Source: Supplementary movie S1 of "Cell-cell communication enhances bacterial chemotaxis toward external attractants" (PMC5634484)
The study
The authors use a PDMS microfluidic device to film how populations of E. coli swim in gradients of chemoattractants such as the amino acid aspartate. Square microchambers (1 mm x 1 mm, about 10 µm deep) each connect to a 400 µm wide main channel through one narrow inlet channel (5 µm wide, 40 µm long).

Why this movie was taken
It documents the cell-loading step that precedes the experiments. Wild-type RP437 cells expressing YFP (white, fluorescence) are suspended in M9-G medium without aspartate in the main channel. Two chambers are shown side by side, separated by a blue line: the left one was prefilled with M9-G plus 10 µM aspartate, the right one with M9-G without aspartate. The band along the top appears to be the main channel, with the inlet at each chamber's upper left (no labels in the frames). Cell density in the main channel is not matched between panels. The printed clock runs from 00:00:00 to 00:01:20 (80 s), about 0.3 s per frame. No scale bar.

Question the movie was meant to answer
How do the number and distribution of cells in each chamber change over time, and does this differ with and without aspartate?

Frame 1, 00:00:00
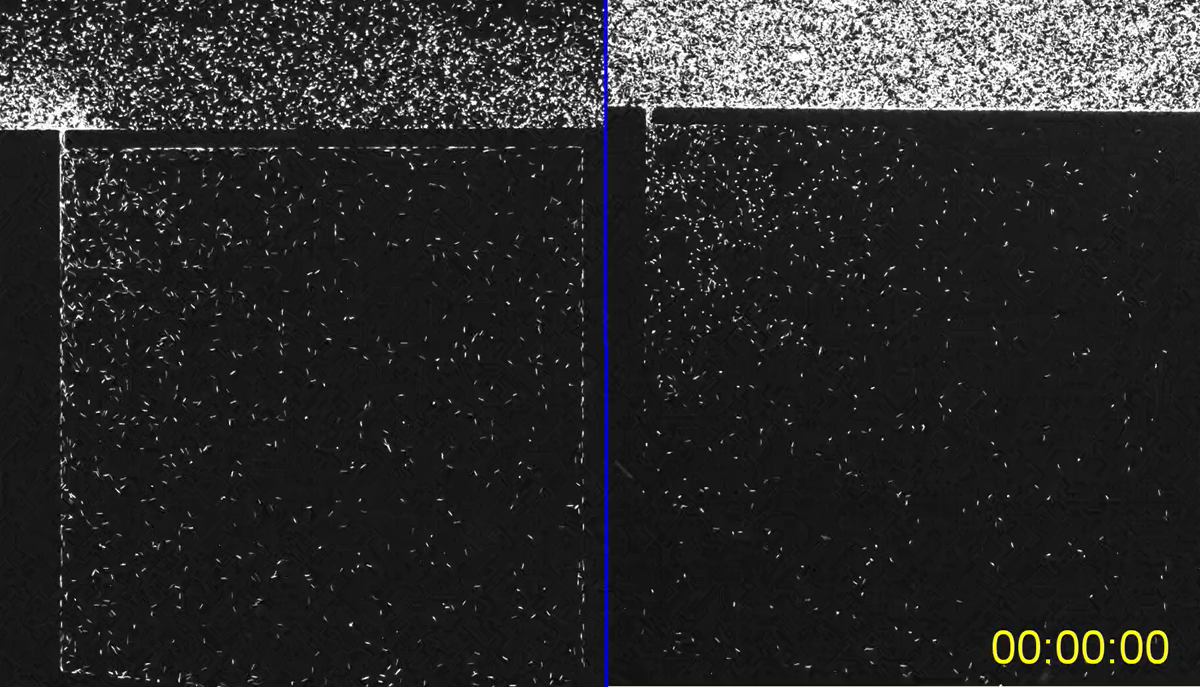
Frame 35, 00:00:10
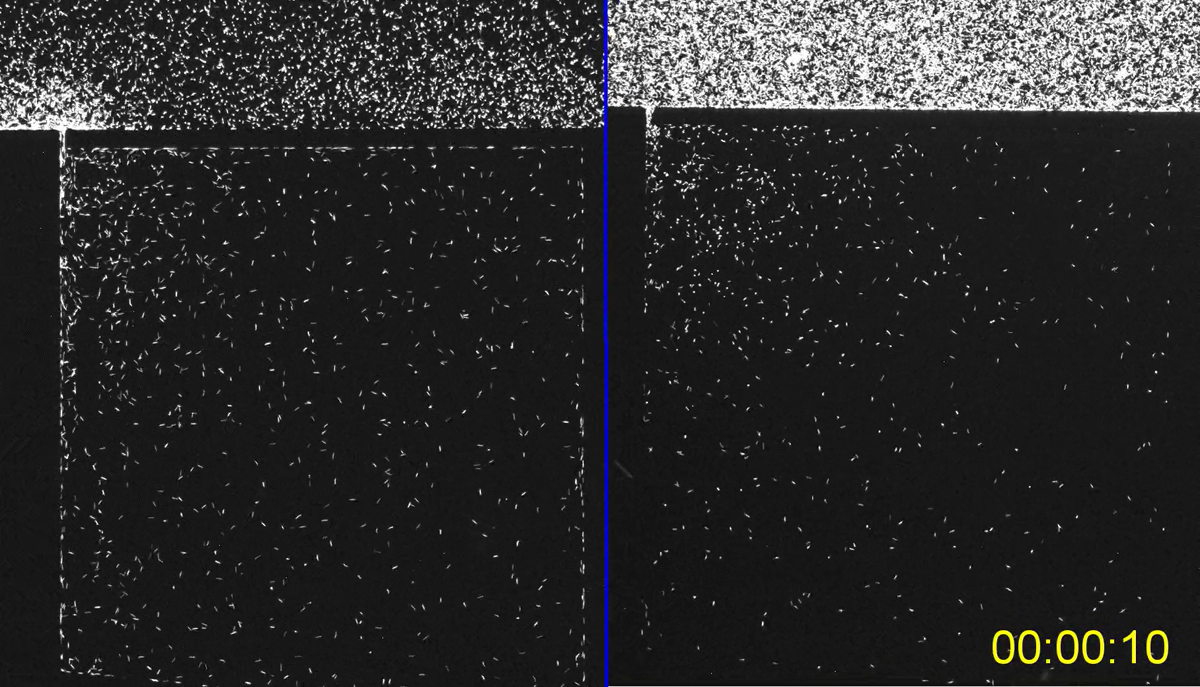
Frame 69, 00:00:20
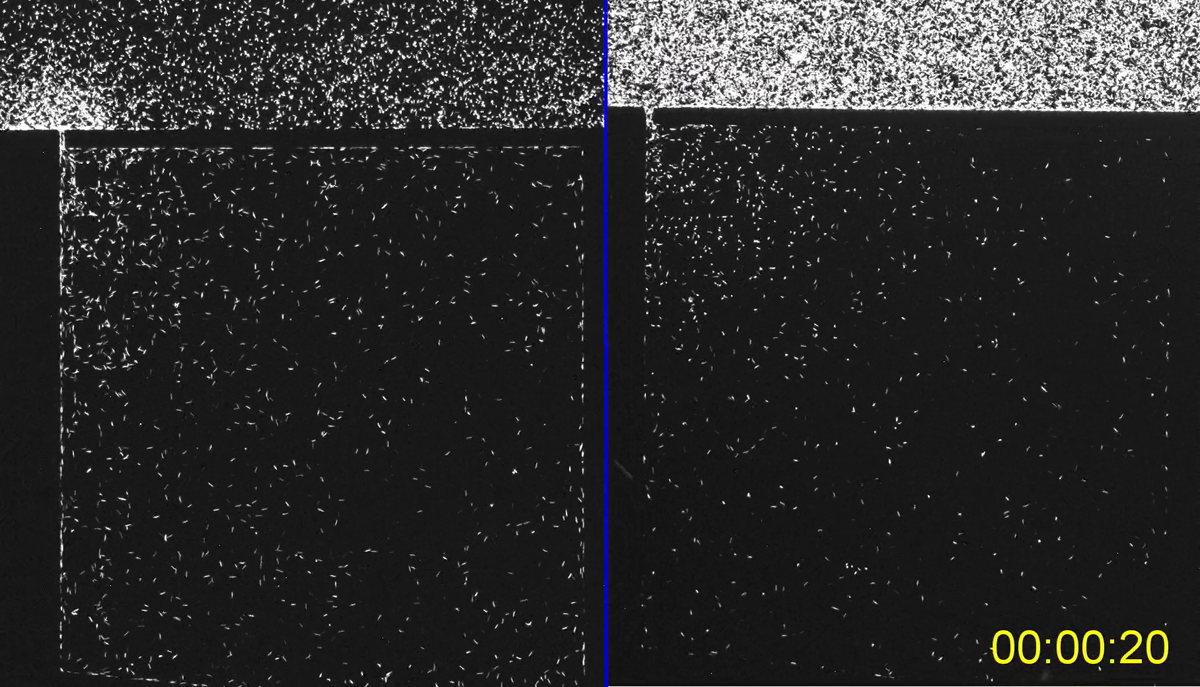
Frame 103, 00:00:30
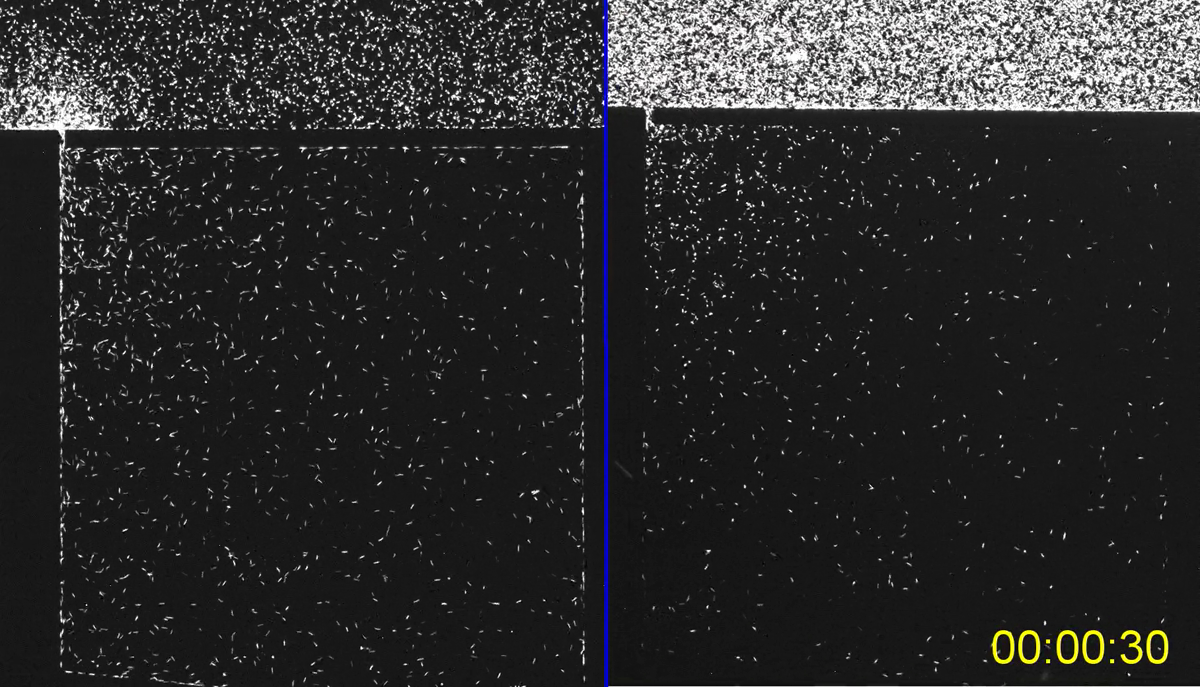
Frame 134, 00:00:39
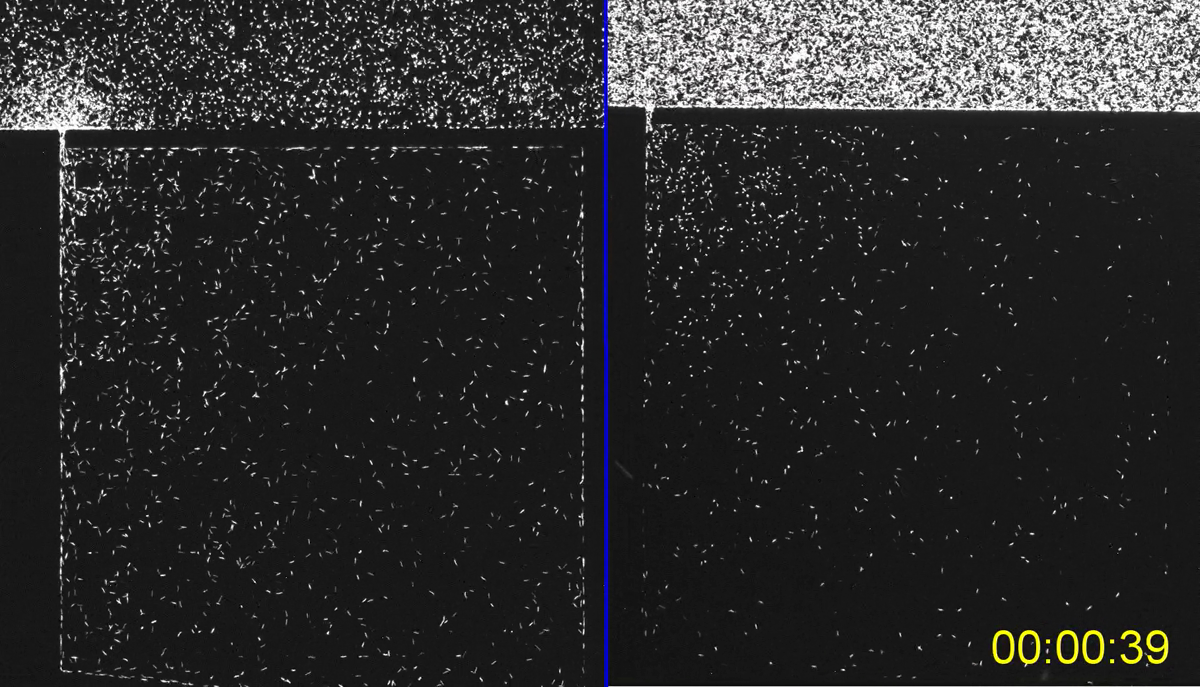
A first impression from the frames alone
Entrants may be transiently smooth-swimming because entering 10 µM aspartate is a step stimulus, which would aid wall-following and rapid spread. Seen: wall swimmers follow the walls for more than 100 µm over several seconds, the walls are well lined on all sides, and the far half doubles in 80 s. The control walls are nearly bare. Established: a sudden rise in aspartate suppresses tumbling until receptor methylation adapts, which can take tens of seconds or longer for a large step. Inference: recent entrants may not yet be adapted, so they run longer, stay on walls longer and disperse faster than cells in plain medium. This competes with the note that treated them as adapted, and with simple crowding of entrants at the wall.

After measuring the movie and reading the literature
Bacteria entering aspartate swim straighter and hug walls
In one filmed chamber containing aspartate, newly loaded bacteria turned about half as often and stayed on a wall about two and a half times longer than bacteria in one plain chamber, but the movie cannot show whether this is a short-lived reaction to entering aspartate.

The key test could not be run: no cell could be followed from the inlet long enough to relate turning to its time since entry, and there is no preadapted or mutant control during entry. The one time test inside the movie went against recovery. What follows rests on one aspartate chamber and one plain chamber.

The behaviour is real. The far half of the aspartate chamber goes from 224 to 459 cells while the control barely changes; influx alone could do this. Cells on the aspartate chamber's far wall glide steadily, while many control wall cells pause and wiggle. Wall residence is about 17.5 s (183 departures) against 6.6 s (106 departures). Fourfold superposition of control frames raises it only to 7.5 s, so tracking errors from crowding do not explain it.

The smooth swimming, which the first reader inferred, is supported. Isolated cells away from obstacles make large turns at 3-4% of steps, against 6-10% in the control, also robust to superposition. Matched by track speed, the difference is about twofold in the two best-sampled bins. Matched by single-step speed it is clear in only one of four bins, so part of it may come from faster cells being loaded.

Transience is not shown. Turning and residence do not return towards control values over 80 s. Cells are probably only minutes old, and adaptation to aspartate can take minutes for large stimuli, so this does not refute it. Nor is entry a clean step: under the loading condition the paper's dye sits at about 45% of its far value at the inlet corner and climbs over more than 500 um.

Already loaded chambers give indirect support. 0 of 3 have the strong wall excess, and 2 of 2 wild-type ones look like the control. Fourfold superposition does not erase the excess in S1, but real collisions, device and imaging differences remain.

I commit at about 0.4 to tumble suppression by rising aspartate with adaptation incomplete; selection of better swimmers is the main rival (0.25).

The paper reports entry counts only; the figures viewed show gradients and exit. Longer residence of smooth cells is known, as is sidewall swimming in aspartate. What is left is their joint appearance in recent entrants, a new case of a known kind.

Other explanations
1) Selection of fast, strongly chemotactic cells by aspartate loading, about 0.25. For: the paper says loading takes competent motile cells; aspartate cells are faster, 39 vs 33 um/s; turning falls with speed in both chambers and step-speed matching removes much of the >60 deg difference. Against: track-speed matching leaves about twofold; 2 of 2 wild-type chambers loaded the same way lack the wall excess.
2) Ordinary chemotaxis in a lasting outward gradient, without a slow transient, about 0.15. For: graded dye; outward turning below inward at 800-1200 um, 0.017±0.004 vs 0.034±0.006. Against: 0.031 vs 0.031 at 500-800 um shows no asymmetry; control has a similar one, 0.052 vs 0.066; inward aspartate cells still turn less than control.
3) Panel or device difference (depth, focus, preparation, main-channel density), about 0.15. One chamber per condition; lower curvature as well as fewer turns could reflect less swimming near glass. Not testable here.
4) Crowding and influx alone, about 0.05. Sufficient for the far-half doubling; not for residence or turning.

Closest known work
Nearest: PMC12442700 (opened, passages): E. coli surface residence falls sharply as tumble bias rises from zero. Same: smoother cells stay longer. Differs: bias set by CheY expression; no aspartate entry.
PMC13078776 (opened, passages): E. coli in L-aspartate gradients swim straight along sidewalls, residence about 2 s. Same: sidewall swimming in aspartate. Differs: steady gradient in lanes.
PMC4892596 (opened, passages): adaptation to aspartate about ten minutes at 1 mM, shorter for smaller stimuli. Same: proposed mechanism. Differs: no walls.
PMC2873904 (opened, passages): FRET adaptation to MeAsp steps, slow on addition. Differs: signalling only.
What is left as new: only that recently loaded cells in an aspartate chamber show low turning together with long wall residence, in one chamber. Not found in 6 searches of open titles and abstracts.

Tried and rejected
Repeated frames, unstable background: none. Crowding as cause of low turning or long residence: rejected by superposition. Flow: control non-motile drift 0.06 um/s (39 cells); aspartate chamber only 4 loosely defined non-motile cells, about 0.3 um/s, small beside swimming but weak evidence. Non-motile mix: 0.40 motile in the control corner, but 0.97-0.99 in both chambers beyond 500 um. All-cell tracking near the inlet: crowding gives false turns, and there turning looks higher, not lower (0.149 within 200 um), so it cannot test fresh entrants. Wall stop rates: aspartate 0.013 (79 steps) vs control 0.034-0.057, but reversals go the other way, 0.089 vs 0.025; aspartate linking is ambiguous there, so neither is used. The reversal test of a check gave zero in both and cannot detect reversals. Count-based wall excess saturates, so intensity was used.

